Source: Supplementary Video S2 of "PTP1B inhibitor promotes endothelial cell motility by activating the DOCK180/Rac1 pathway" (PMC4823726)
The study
The authors treat cultured human endothelial cells with small-molecule inhibitors of the enzyme protein tyrosine phosphatase 1B (PTP1B), and test how this affects cell adhesion, spreading and migration and which signalling pathways are involved.

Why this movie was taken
To follow the behaviour of live cells continuously after seeding. It shows telomerase-immortalized human microvascular endothelial (TIME) cells treated with the PTP1B inhibitor PTPI22 (PTP Inhibitor XXII; 10 µM is the paper's working concentration). Cells were pretreated for 1 h, harvested, resuspended in serum-free medium, seeded in 6-well plates at 100,000 cells per well and allowed to adhere for 3 min before filming. A companion movie, Supplementary Video S1, shows untreated cells. Single panel, phase contrast light microscopy with a digital camera; no fluorescent marker. The recording is stated to last 20 min; the file has 446 frames. No clock or scale bar is visible in the frames supplied, and the well coating is not stated for this movie.

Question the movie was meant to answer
How do the shape and size of inhibitor-treated cells behave over time after they are seeded?

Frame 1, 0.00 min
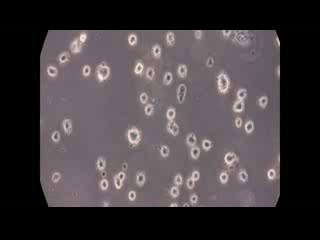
These human microvascular endothelial cells have just been lifted from their dish and must rebuild their attachments. In adherent cells generally, integrins bind matrix proteins on the substrate, cluster, and signal through FAK and Src. Rac and Arp2/3 then push out actin-rich lamellipodia, while RhoA-driven myosin tension in the cortex resists flattening and can drive blebbing. PTP1B, an ER-anchored phosphatase, removes phosphate from tyrosines on this pathway. In other cells it can activate Src by removing its inhibitory phosphate, and it also acts on p130Cas and growth-factor receptors, so blocking it could either hinder or promote spreading. The movie tests which shape and size changes follow when PTPI22 is present.

At this point, minutes after seeding, nearly all cells are still rounded and thick, as their bright phase halos around small dark centres show. They lie singly or in pairs and small clusters, and none shows a clear broad lamella. Several larger cells have knobbly edges, probably blebs or early protrusions, though one still frame cannot separate these from attached debris. A few have weaker halos, including one elongated cell near the middle, and may be flatter. The shared oval shape probably reflects image stretching rather than polarity. Halos alone cannot show how firmly the cells are attached.

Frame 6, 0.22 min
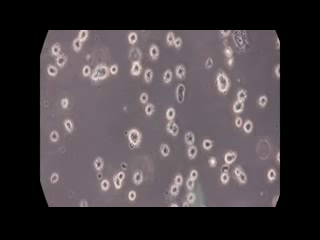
The population is still landing, so cells are at different stages of attachment. Gravity is delivering new cells: rounded ones have appeared beside the large upper-left cell or cluster, in the open area below it, and next to several resident cells. Faint rings and glowing blobs elsewhere are probably cells still above the focal plane. At roughly 5-10 µm/s, a typical sinking speed for a cell this size, several minutes of settling through the medium is expected.

Cells already down barely shift, so they are resting on the substrate and perhaps forming first integrin bonds, though stillness alone does not prove adhesion. None has extended a clear lamella, and the elongated cell keeps its shape. Scalloped edges on several cells could be cortical blebs, but compression makes their changes unreliable.

One correction: some weak halos I read as possible flattening were probably cells still settling, since the faint left-hand cell has become sharper and narrower. Later growth in cell number must therefore be kept separate from spreading.

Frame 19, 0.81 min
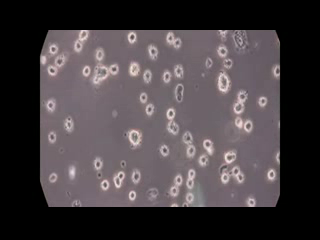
The population is still settling, and the first surface activity now shows in cells that have landed. Cells arriving beside the large upper-left cluster and toward the left edge drift sideways as blurred rings or glows, then sharpen into haloed, dark-centred cells and slow almost to a stop. That fits medium flow slackening near the dish floor, so this is passive transport rather than migration; early integrin bonds may also help hold them, but the movie cannot separate the two.

The oval left-hand cell was smooth-edged, then became rounder and gained small rounded knobs that persist for several frames. The newcomer above it roughened within half a minute of slowing. This strengthens the case for cortical blebbing, probably myosin-driven pressure pushing membrane off weakly anchored cortex, although early actin protrusions and focus changes remain possible.

No cell has a clear lamella, and the elongated cell holds its shape, so Rac-driven spreading is not yet evident. An inhibitor effect cannot be judged without the untreated movie.

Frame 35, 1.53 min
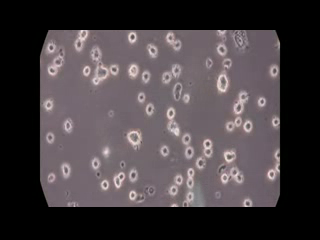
Suspended cells are still arriving, and those already down appear to be held unequally. One sinking cell shrinks from a wide faint ring to a compact bright body as it drifts left, coming to rest against the central pair. Another drifts the same way to a place beside the elongated cell, so residual medium flow, not chemotaxis or cell-cell attraction, probably brings these neighbours together.

Several landed cells, including the elongated one, creep a little in that same direction while others stay put, and none is seen to creep the opposite way. This refines my earlier statement that settled cells barely shift: some are probably only loosely tethered, whereas the stationary ones may have more integrin bonds or simply meet slower flow.

The knobs on the left-hand cell are now less distinct, and several other cells look smoother. Retracting blebs could explain this, since actomyosin typically pulls blebs back within a minute or two, but sharper focus could too. No cell has formed a lamella, so spreading has not visibly begun.

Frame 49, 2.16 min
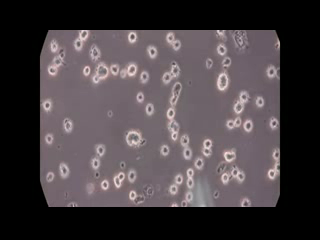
Settling continues, and the elongated cell's apparent growth is mostly a new contact rather than spreading. The newcomer beside it slides onto its lower end as a bright body, then loses its glow and sharpens as it comes down, leaving a longer two-lobed outline. The weak halo on the newcomer's side could mean it is flattening, but optical overlap between the two is just as likely. Other cells are still on their way down: one crosses over residents near the upper cluster, and a new blurred body appears at lower left.

The large knobbly cell near the centre-left becomes rounder and rougher-edged while a dark appendage swings around its rim. Blebbing driven by cortical tension, or partial rolling of a loosely tethered cell carrying debris, could explain this; a dark spot on its opposite side stays put, arguing against rolling as a rigid body.

No clear lamella has formed, so Rac-driven spreading is not yet visible.

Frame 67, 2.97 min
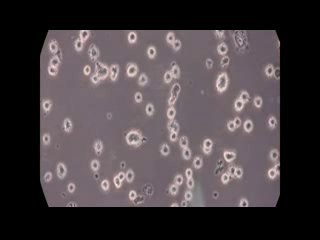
The lower-left blurred body proves to be a sinking cell: it is carried leftward while shrinking to a bright compact body, then sharpens into a dark-centred ring and almost stops by about 2.7 min. Another small body slides onto a cell beside the upper-left cluster, so that cell's longer, two-lobed outline is again probably contact or overlap rather than spreading.

Resident cells are changing shape individually. The large cell in that cluster goes from rounded to angular, with a point at its upper edge that persists in the last frames. This could be an early actin protrusion, a bleb, or attached material. The left-hand cell loses its dark upper knob, as bleb retraction or slight rolling would produce, while a cell to its lower right acquires one underneath. Several left-side cells still creep leftward, consistent with loose tethering.

Halos remain bright and no broad lamella has formed, so sustained Rac-driven spreading is still not evident.

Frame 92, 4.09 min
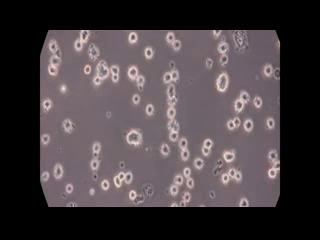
Landed cells are reshaping their surfaces locally, but none is visibly spreading. The point on the large cell in the upper-left cluster broadens into a rounded lobe within about half a minute and persists. This favours a bleb inflated by cortical pressure, or a small attached cell shifting position, over the narrow actin protrusion I considered. The left-hand cell also becomes rounder, with new dark knobs on one side that last from about 3.3 min, so its surface still cycles between smooth and knobbly. On the large centre-left cell, the appendage slides down the rim and is lost from view, while the opposite spot stays, suggesting attached material swept beneath or released.

The elongated cell and its newcomer now show separate outlines, as do the two bodies beside the cluster, confirming contact rather than spreading. Another sinking cell drifts left, slowing as it condenses, and several residents still creep that way, consistent with weak tethering. Bright halos and absent lamellae show that Rac-driven flattening has not visibly begun.

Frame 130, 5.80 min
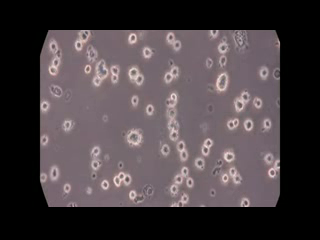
Weak attachment is now exposed by the elongated cell. It leans away from its column around 4.7 min, and by 4.9 min only a compact bright ring sits above its neighbour. A change this abrupt fits a poorly anchored cell or doublet tipping end-on better than active contraction, so its long shape was probably never true spreading. Other residents still creep leftward, though fewer than before, again suggesting few load-bearing integrin bonds.

The large centre-left cell instead stays in place while knobs come to surround its rim and its halo breaks up. Widespread blebbing under cortical tension is the likeliest cause, although small actin protrusions at a forming contact edge remain possible.

Near the left edge, the glowing body becomes a haloed ring by 4.4 min and a thin-edged, low-contrast oval by 4.9 min. Half a minute is too short for spreading, so it is more likely a damaged cell or ghost coming into focus as it lands. A second, fainter thin-edged oval settles beside it from about 5.6 min. No broad lamella has appeared, so the population still lacks visible sustained spreading; without the untreated movie, this cannot be assigned to PTP1B inhibition.

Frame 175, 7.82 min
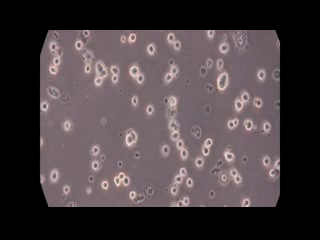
The first plausible spreading event appears in one cell in the lower-right group. It was a compact bright ring at 5.8 min; from about 6.5 min a thin, roughly circular rim develops around its body and persists. An actin-driven isotropic lamella would look like this, but so would a ballooning membrane in a damaged cell, so it needs to be followed.

The large centre-left cell does the opposite: its knobs disappear by about 7.1 min, leaving a smooth, smaller oval that then looks two-lobed. Bleb retraction under myosin tension fits, although loss of attached debris could contribute, and the lobes may be two cells coming into view. The knobs were therefore not stable spreading edges.

At the top of the central column, the perched bright body drops onto its neighbour and loses its halo, through overlap or flattening. Another dim cell lands already thin-edged and granular, strengthening the ghost explanation. Most cells remain rounded, so spreading is at best isolated.

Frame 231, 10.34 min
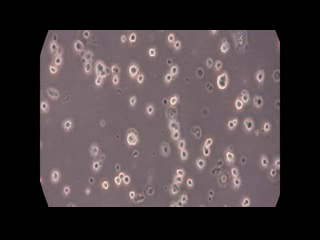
Spreading now looks like it is starting in several separate cells, at different times. The cell just beside the lower central column keeps its dark body while its halo steadily fades, to about half its earlier strength by 10.3 min, and a thin margin begins to show around it. This change in place fits Rac/Arp2/3-driven isotropic spreading better than a cell landing or touching a neighbour, although its outer edge is not yet beyond the old halo. A cell in the lower-left pair and one near the right edge also gain faint margins by 10.3 min.

The first candidate, in the lower-right group, keeps its circular rim, which creeps outward slowly while its central body dims. An advancing lamella around a thinning body would do this. Membrane ballooning with loss of contents from a damaged cell could too, but the rim neither bursts nor collapses, so it remains a reasonable example.

Two lower-right cells and another near the right edge develop ragged or thread-like edges, possibly filopodia, small blebs or attached material. The large centre-left cell shows a knobbly upper rim again, so its smoothing was temporary. Most cells remain rounded, suggesting cortical tension still outweighs adhesion in them.

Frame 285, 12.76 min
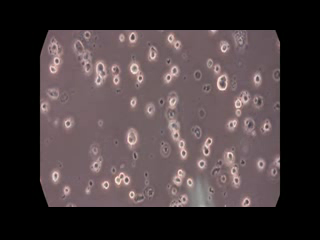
Spreading has become multicellular but remains asynchronous. The cell beside the lower central column now has a "fried-egg" form, a small central body inside a distinct thin rim, as expected when Arp2/3-driven actin pushes outward all round and new integrin bonds hold the edge. Near the right edge, another cell's halo fades from about 11.1 min while a broad, uneven margin widens around its dark body. A cell in the lower-right group and one left of the central column follow, gaining margins in place over one to two minutes. At the top of the central column, the cell that dropped there pushes a thin rim out on its free side from about 11.6 min.

Shape change is not always isotropic: an isolated upper-central cell pushes out one side from about 11.1 min and becomes egg-shaped, through either a large bleb or a local protrusion. The large centre-left cell loses its knobs again and lengthens, still with a bright halo.

My first spreading candidate's rim loses contrast yet widens by roughly a tenth in radius, so it is probably thinning as it advances. Many cells remain compact, probably with adhesion still insufficient to overcome cortical tension.

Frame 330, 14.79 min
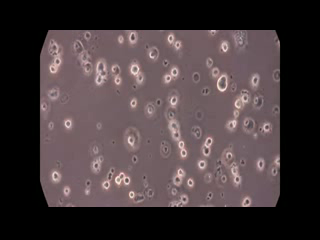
Spreading now takes hold in cells that had been blebbing. The large centre-left cell starts to lose its bright halo by about 13.1 min. Within the next minute a broad, thin margin surrounds its shrinking central body, wider on one side, and then persists. Arp2/3-driven lamella growth held by new integrin bonds is the likeliest cause, probably drawing on membrane stored in surface folds and blebs. A ballooning membrane in a damaged cell remains possible, although the central body stays well defined. One body within one margin weakens my two-cell reading of its earlier lobes.

The egg-shaped upper-central cell becomes ragged, then rounds into a larger form with a thin rim from about 14.1 min, so its one-sided bulge was transient and gave way to more isotropic spreading. The upper cell in the lower-right group also widens its margin mainly on one side.

Many neighbours stay compact and bright, and a sinking body still arrives at lower right, so differing landing times may explain part, but not all, of this asynchrony.

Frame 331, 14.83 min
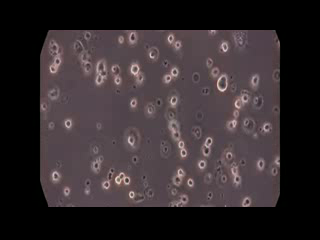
The cells did not visibly change over this interval of two to three seconds. That is expected, because lamella edges in spreading cells generally advance by micrometres per minute, so even an actively growing margin would move only a fraction of a micrometre here. The large centre-left cell keeps its compact central body inside a broad thin margin, the rounded upper-central cell keeps its rim, and the compact, bright-haloed neighbours stay where they were.

The whole field, including cell-free areas, darkens at once, so this is a lighting or exposure change. The thin margins, such as the one around the cell beside the lower central column, therefore look fainter without having retracted. From here, spreading should be judged by outline and margin width rather than by halo brightness compared with earlier frames.

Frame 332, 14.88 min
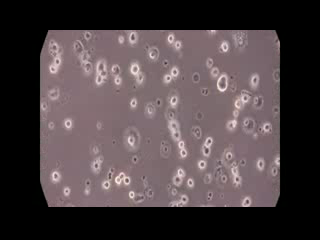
The cells show no resolvable change over these roughly three seconds, as expected for margins that advance by micrometres per minute at most. The large centre-left cell keeps its compact central body inside a broad thin margin, and the upper-central cell keeps its rounded rim. The cell beside the lower central column also keeps its thin outline, so these three cells have neither retracted nor collapsed. Compact neighbours, including the small lower-left cluster, stay rounded and in place, probably because cortical tension still outweighs adhesion in them.

The whole field brightens again, including cell-free areas, and overshoots its level before the dark frame, so the paler margins and stronger glow around several cells are not evidence of new spreading or rounding. Outline and margin width remain the safer measures of spreading.

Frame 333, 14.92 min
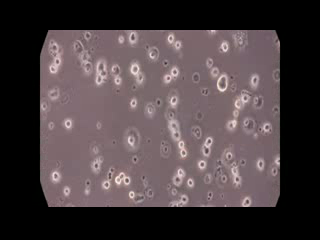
The cells again show no resolvable change over these two to three seconds, as expected when lamella margins advance by micrometres per minute. The large centre-left cell and the upper-central cell keep their central bodies within thin rims, and compact neighbours stay rounded and in place, so there is no sign of collapse, detachment or a sudden contraction.

The very faint, thin-edged oval beside the low-contrast cell near the left edge is an old resident, in place since it settled at about 5.6 min; it is simply easier to see after the lighting change. It neither formed nor spread in this time. Without a clear central body it is more likely a thin ghost of a damaged cell than a spreading one, and nine minutes without visible widening supports that. Thin margins may therefore be undercounted in this movie, and a rim's first visible frame need not mark when it began.

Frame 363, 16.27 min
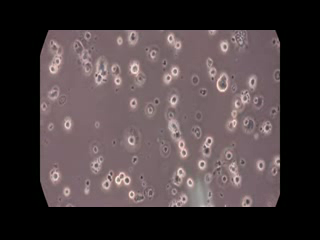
Spreading recruits more cells while others are still blebbing. Beneath the bright round cell in the upper left-centre, a neighbour loses its halo and widens in place into a low-contrast disc with a thin rim, as Arp2/3-driven lamellae held by new integrin bonds would produce. Cells that had already begun keep advancing: the rim of the upper cell in the lower-right group widens by about a fifth in radius, and the rim on the free side of the cell topping the central column moves on outward. The small cell left of the large centre-left cell holds its wide, faint margin. The large cell keeps its broad margin, now even lower in contrast, probably because it is thinning, around a compact central body. Such persistence favours true spreading over a transient bleb.

In the lower-right group, one cell bears short spikes along its lower edge from about 15.1 min, but they are gone by 16.3 min, leaving it rounder. Filopodia or retracting blebs fit better than stable adhesions, though shed debris is possible. Its upper neighbour roughens, and a smooth lower-left cell gains knobs, so cortical tension remains active.

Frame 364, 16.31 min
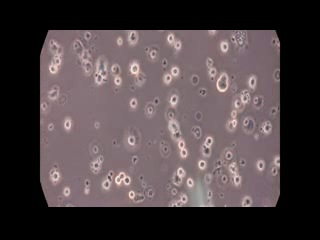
The cells show no resolvable change over these two to three seconds, as expected for lamellae that advance by micrometres per minute at most. The large centre-left cell keeps its compact central body inside a wide, thin margin. The newly flattened neighbour beneath the bright upper left-centre cell and the cell left of the large one also hold their outlines, so none has retracted or detached. Slight differences in how clearly these margins show are within brightness and compression flicker and should not be read as growth or thinning.

The faint oval near the left edge has kept its place for more than ten minutes, so it is a real, settled structure rather than a coding artefact. It still lacks a defined central body, which continues to favour a ghost of a damaged cell over a spreading one. Compact, bright-haloed cells stay rounded beside flattened ones, so the population remains asynchronous.

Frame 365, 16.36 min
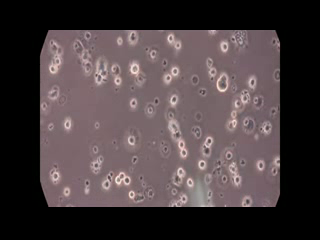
The cells show no resolvable change over these two to three seconds, as expected when lamellae advance by micrometres per minute at most. The large centre-left cell keeps its compact central body within a broad margin, and the newly flattened neighbour beneath the bright upper left-centre cell keeps its low-contrast disc. Compact cells, including those in the upper-left cluster, stay rounded and in place.

The one apparent loss is at the small cell left of the large centre-left cell, where the faint wide rim is no longer distinguishable around an unchanged central body. A real lamella collapse this fast would probably also leave ruffles, retraction fibres or a rounder, brighter body, and none is seen. Compression, together with the slightly darker background, has more likely hidden the rim. That cell's spreading therefore needs later frames to confirm it. The faint oval near the left edge remains in place, still without a defined central body.

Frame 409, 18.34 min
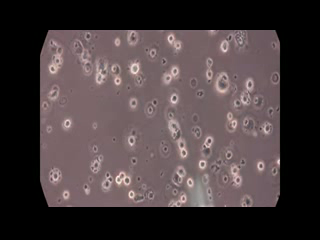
Spreading and cortical contraction now proceed side by side, and at least one early margin proves unstable. The large pear-shaped cell at upper right loses its waist and much of its halo from about 17.3 min, while its outline widens and rounds. This suits flattening as adhesion begins to overcome cortical tension, though a large bleb merging back into the body could look similar.

Other cells remain strongly contractile. The lower-left cell becomes ringed by knobs and persists as a rosette, and the bright upper left-centre cell gains a crown of short projections; both are probably blebs, although filopodia are possible in the latter.

The neighbour beneath that bright cell narrows into a granular oval, so its low-contrast disc was not stable spreading. The large centre-left cell's margin fades but keeps a faint wide outline around an unchanged central body, so it is more likely thinning than retracting. A pale, blurred body drifts in from about 17.4 min and darkens over that margin by 18.3 min; it is a small settling particle or fragment, not part of the cell. The rims of the upper-central cell and the upper lower-right cell go on widening.

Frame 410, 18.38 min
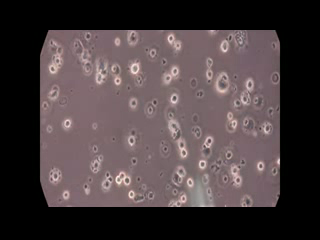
The cells show no resolvable change over these two to three seconds, too short for a lamella edge advancing micrometres per minute to move visibly. The lower-left rosette keeps the same ring of knobs and the bright upper left-centre cell keeps its short projections. Neither cell shows a bleb inflating or collapsing, although blebs in other cells usually take several seconds to grow and longer to retract.

The large upper-right cell keeps its rounded outline, but a bright halo still follows its lower edge. It is therefore probably still thick, so my reading of flattening there should stay tentative; a bleb merging into the body remains just as plausible. Two cells near the right edge still have small, off-centre bodies within broader thin margins, and the cell beside the lower central column keeps its rim, so these margins show no sudden retraction. Compact neighbours remain rounded.

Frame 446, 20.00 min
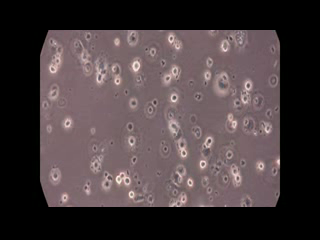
Cortical blebbing gives way to smoother, flatter forms in some cells, though spreading stays uneven to the end. The lower-left rosette loses its knobs by about 19.2 min and keeps a small central body within a smooth, thin oval margin. Myosin-driven bleb retraction followed by adhesion-supported lamella growth is the likeliest sequence. The bright upper left-centre cell also loses its crown but stays bright and round, so bleb loss alone does not produce spreading.

The large upper-right cell's halo softens and broadens, strengthening the case for flattening, although it remains fairly thick. Wide, faint rims persist around the large centre-left cell and its small left neighbour, consistent with very thin lamellae near the limit of detection. The small dark body that landed on the large cell's margin slides away from its central body, so it was never firmly held. My first spreading candidate and the upper cell beside it end with rims about twice as wide as the bright ring of a rounded cell.

Many cells remain compact at 20 min. Attributing this balance between adhesion and cortical tension to PTP1B inhibition requires comparison with untreated cells.

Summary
Spreading requires integrin adhesions and Rac/Arp2/3-driven lamellae to overcome myosin-based cortical tension. PTP1B acts on tyrosine signals, including Src and p130Cas, that help set this balance; fibroblasts lacking it fail to restrain RhoA-myosin and lack a normal early lamellipodium (PMC4728310). Here, most cells began rounded and haloed, and others settled, notably until about 5 min. About a third of tracked landed cells crept one way with residual flow; almost none did after 10 min. From 0.8 min, several cells alternated between smooth and knobbly surfaces, probably through blebbing. An elongated cell near the middle shortened abruptly at 4.7-4.9 min, likely by tipping.

The first thin rim appeared at about 6.5 min and widened to the end. By 12.8 min the cell beside the lower central column had a "fried-egg" form, and the cell topping that column was extending a rim. The large centre-left cell lost its knobs, lengthened, then gained a broad margin at 13-14 min. The lower-left cell went from knobbed to smooth-margined by about 19.2 min. At 20 min flattened-looking and compact cells lay side by side.

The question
Largely answered for shape, partly for size. Treated cells changed individually and out of step. Before spreading, shape cycled reversibly through knobs and smooth outlines; once a thin rim formed, it usually persisted and widened. The first candidate's rim grew about a third in radius from 8.5 to 20 min, and its upper neighbour's about half from 14.6 to 20 min, while the cell beside the lower column soon stopped. One neighbour's disc narrowed, and many cells stayed small and round. The bright halo area of the field fell from about 11% at 3-4 min to 6% at 20 min.

Untreated cells (Video S1) also settle, creep, roughen and lose halo, from about 9% to 6%. By eye, at the end about a dozen treated cells carry a wide clear rim, against two or three untreated ones. This is one field each, judged unblinded and sensitive to focus, so it does not establish that the inhibitor promotes spreading; the treated field simply shows no obvious deficit. True contact area cannot be measured here.

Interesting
1. Blebbing preceded a broad margin in the large centre-left and lower-left cells. Folded membrane and cortical contractility may prime spreading, but two cells are weak evidence. Confidence is low to moderate. Image actin and membrane markers with and without inhibitor, and add blebbistatin.

2. Several margins are smooth and nearly circular around small bodies, some off-centre, and widen slowly without bursting. Similar rims occur in a few untreated cells, so they are not unique to the drug. I favour isotropic lamellae over membrane balloons of injured cells; confidence in the widening is high, in the cause low to moderate. Use interference reflection or TIRF for substrate contact, paxillin for adhesions, and a viability dye.

3. Small dark bodies become more numerous after 6 min in treated cells; the untreated movie has some too. At least three arrive from suspension, fading in away from cells or as pale blurs that darken (one lands on the large cell's margin at 18.3 min), so slow settling explains part of the rise. They could be shed blebs, apoptotic fragments or debris. Confidence in the increase is high, in its source low. Compare cell-free medium, with annexin V and caspase reporters.

